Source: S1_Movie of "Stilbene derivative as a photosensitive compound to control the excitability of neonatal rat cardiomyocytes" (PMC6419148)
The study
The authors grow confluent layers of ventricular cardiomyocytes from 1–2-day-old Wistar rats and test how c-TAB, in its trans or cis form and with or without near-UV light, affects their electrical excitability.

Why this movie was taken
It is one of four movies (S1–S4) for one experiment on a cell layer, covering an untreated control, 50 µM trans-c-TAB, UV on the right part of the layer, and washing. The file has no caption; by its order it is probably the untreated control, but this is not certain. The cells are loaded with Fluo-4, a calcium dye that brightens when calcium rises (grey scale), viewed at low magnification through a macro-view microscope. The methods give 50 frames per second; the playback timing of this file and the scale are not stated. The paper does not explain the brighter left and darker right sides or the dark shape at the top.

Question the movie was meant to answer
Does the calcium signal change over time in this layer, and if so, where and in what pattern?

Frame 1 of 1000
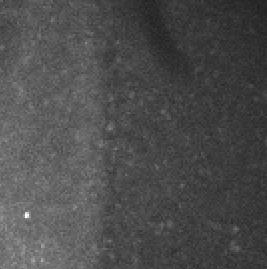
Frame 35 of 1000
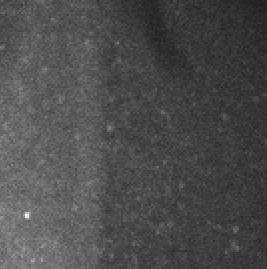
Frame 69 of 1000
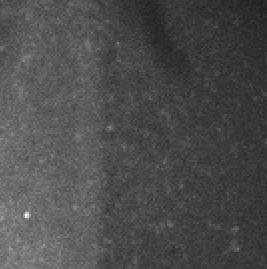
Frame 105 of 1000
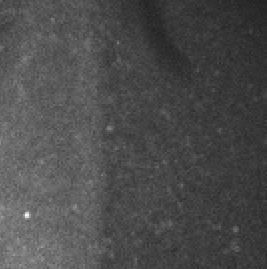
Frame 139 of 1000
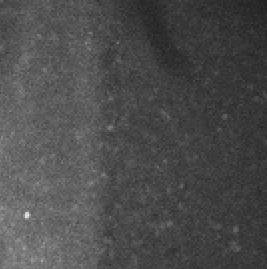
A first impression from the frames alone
The optical border is also a functional border, on the side assigned to UV. The fractional Fluo-4 rise drops from about 4-6% to about 2% just past the border, arrives late, and mostly dies further in. Uneven illumination alone should scale resting and peak signal together, keeping the fractional rise unless there is a large background offset, and would not delay activation. The darker side is the right side, which the wider experiment exposes to UV. Earlier light exposure, bleaching or lower cell density there are all possible guesses, so this may not be a uniform untreated layer.

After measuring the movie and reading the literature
Brightness edge is a screen, not cells
The straight bright/dark edge across this sheet of heart cells is a screen under the dish for later UV shading; calcium waves cross it without the claimed halving of the signal, and mostly slow and fade further on, along an uneven front.

Two things first. No cell-free background or cell stain exists here, so the true fractional rise and cell density on each side cannot be tested. And some measurements go against my reading: the absolute calcium signal is lower just right of the edge in 25 of 30 band-beats in S1 and 20 of 21 in S3.

The first reader proposed that the straight edge between bright left and dark right is also where excitation fails. The edge itself is not a feature of the cells. The supplement states that it is a screen beneath the sample, used to make UV and shadow zones. S4 agrees: it contains the same cells, displaced 6 px one way, while the edge lies about 10 px the other way; in S3 neither moved appreciably.

The claimed fall from 4-6% to 2% at the edge is not there. After removing about 23 grey levels of background, the fractional rise halved in 0 of 30 band-beats, and was equal or higher on the right in 23 of 30 (median 1.18). The exception is rows 80-117, lower in 6 of 6 beats. In S3 the halving is seen in 0 of 21 (median 0.98), with 10 of 21 equal or higher. Absolute signal falls modestly, by a median of 14% in S1 and 30% in S3. Whether that is dimmer light or weaker cells is unresolved: texture contrast was meant to decide it and gave mixed results.

The larger fall comes later. Half-amplitude lies 25-65 px beyond the edge over most rows, along a ragged line, and placebo edges at x 135 and 145 give bigger drops than the true edge in four of five bands. Arrival is late on the right: in rows 160-200, from 0 file frames at x=102 to 12 at x=150. This slowing begins near the edge in the lower rows, so partial coincidence is not excluded. At x>170, 22 spots still flash, with no consistent phase in the 12 listed, so some cells there are alive.

Why conduction declines is untested. Patchy recruitment is familiar: Fig. 4 controls have silent margins, and the same laboratory reports delay and block in layers rich in non-conducting cells. The source plots the decline in Fig. 3A, crossing the dashed line and turning late and black, without discussing it in the passages read.

What remains is a caution about one dish: if S1 is truly the control, the half later exposed to UV was already the weaker conductor. Labels are not beyond doubt, since S2 matches no other field and S3, plotted as silent, beats regularly. The proposed functional border is not supported, and what is left is mostly ordinary.

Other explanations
1. Functional border at the edge. For: slowing starts near it in lower bands; rows 80-117 fall 6 of 6; absolute dF falls in 25 of 30 (S1) and 20 of 21 (S3). Against: fraction halves in 0 of 30 and 0 of 21; larger falls at placebo edges further right in 4 of 5 S1 bands. About 0.15, mostly for a mild effect.
2. Earlier UV, bleaching or blue-light damage of the right half. For: weaker, slower right; labels not fully secure (S2 matches neither S1, S3 nor S4; Fig. 3A looks by eye more like S4's map than S1's). Against: supplement calls S1 control; the limit is ragged and beyond the screen edge. About 0.12.
3. Illumination or offset explains the whole fade. For: 23 levels of offset lower raw ratios on the dim side. Against: after correction the rise still falls to 1.3-3.3% by x 138-154 in four of five bands (5.7% in the fifth) and to 1.6-2.6% by x 154-170 in all five, and arrival is late. About 0.05.
4. Empty or dead right side. Against: 22 spots at x>170 flash above 5 robust sd, 0 in the sign-flipped control; the 12 listed show no consistent phase with the main beat. About 0.03 for the whole right side.
Rivals 1 and 2 overlap.

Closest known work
Nearest: PMC6419148 (source, opened): explains the border as a screen and plots control activation across it. Left over: only that the pre-UV decline to the right is not discussed in the passages read.
PMC6438583 (opened at passages), same laboratory: Fluo-4 mapping of neonatal rat layers with many non-conducting cells shows local block, delay and fractionated waves. Same: incomplete, delayed recruitment. Differs: known fibroblast mixtures, electrode stimulation, no screen; composition here unknown.
PMC4452796 (abstract only): spontaneous activity varies with substrate. PMC4807758 (abstract only): AzoTAB on ion channels. Neither addresses this border.

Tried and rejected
S2 registration, including flips: no match above chance. S4 fractional rise: baseline looks subtracted, noise correlated between frames (lag-1 0.57); its dF does fall across the edge (rows 140-200: 15.2 to 7.3), which I cannot interpret. Whether S4's slow zone follows cells or screen: ambiguous. Texture contrast as proof of added background light: first pooled result (1.11, 1.05) did not hold by band, withdrawn. A check nulls overlapped beats, discarded. Fig. 3A/S4 resemblance judged by eye only. No physical velocity derived: scale and playback timing of the file not stated.

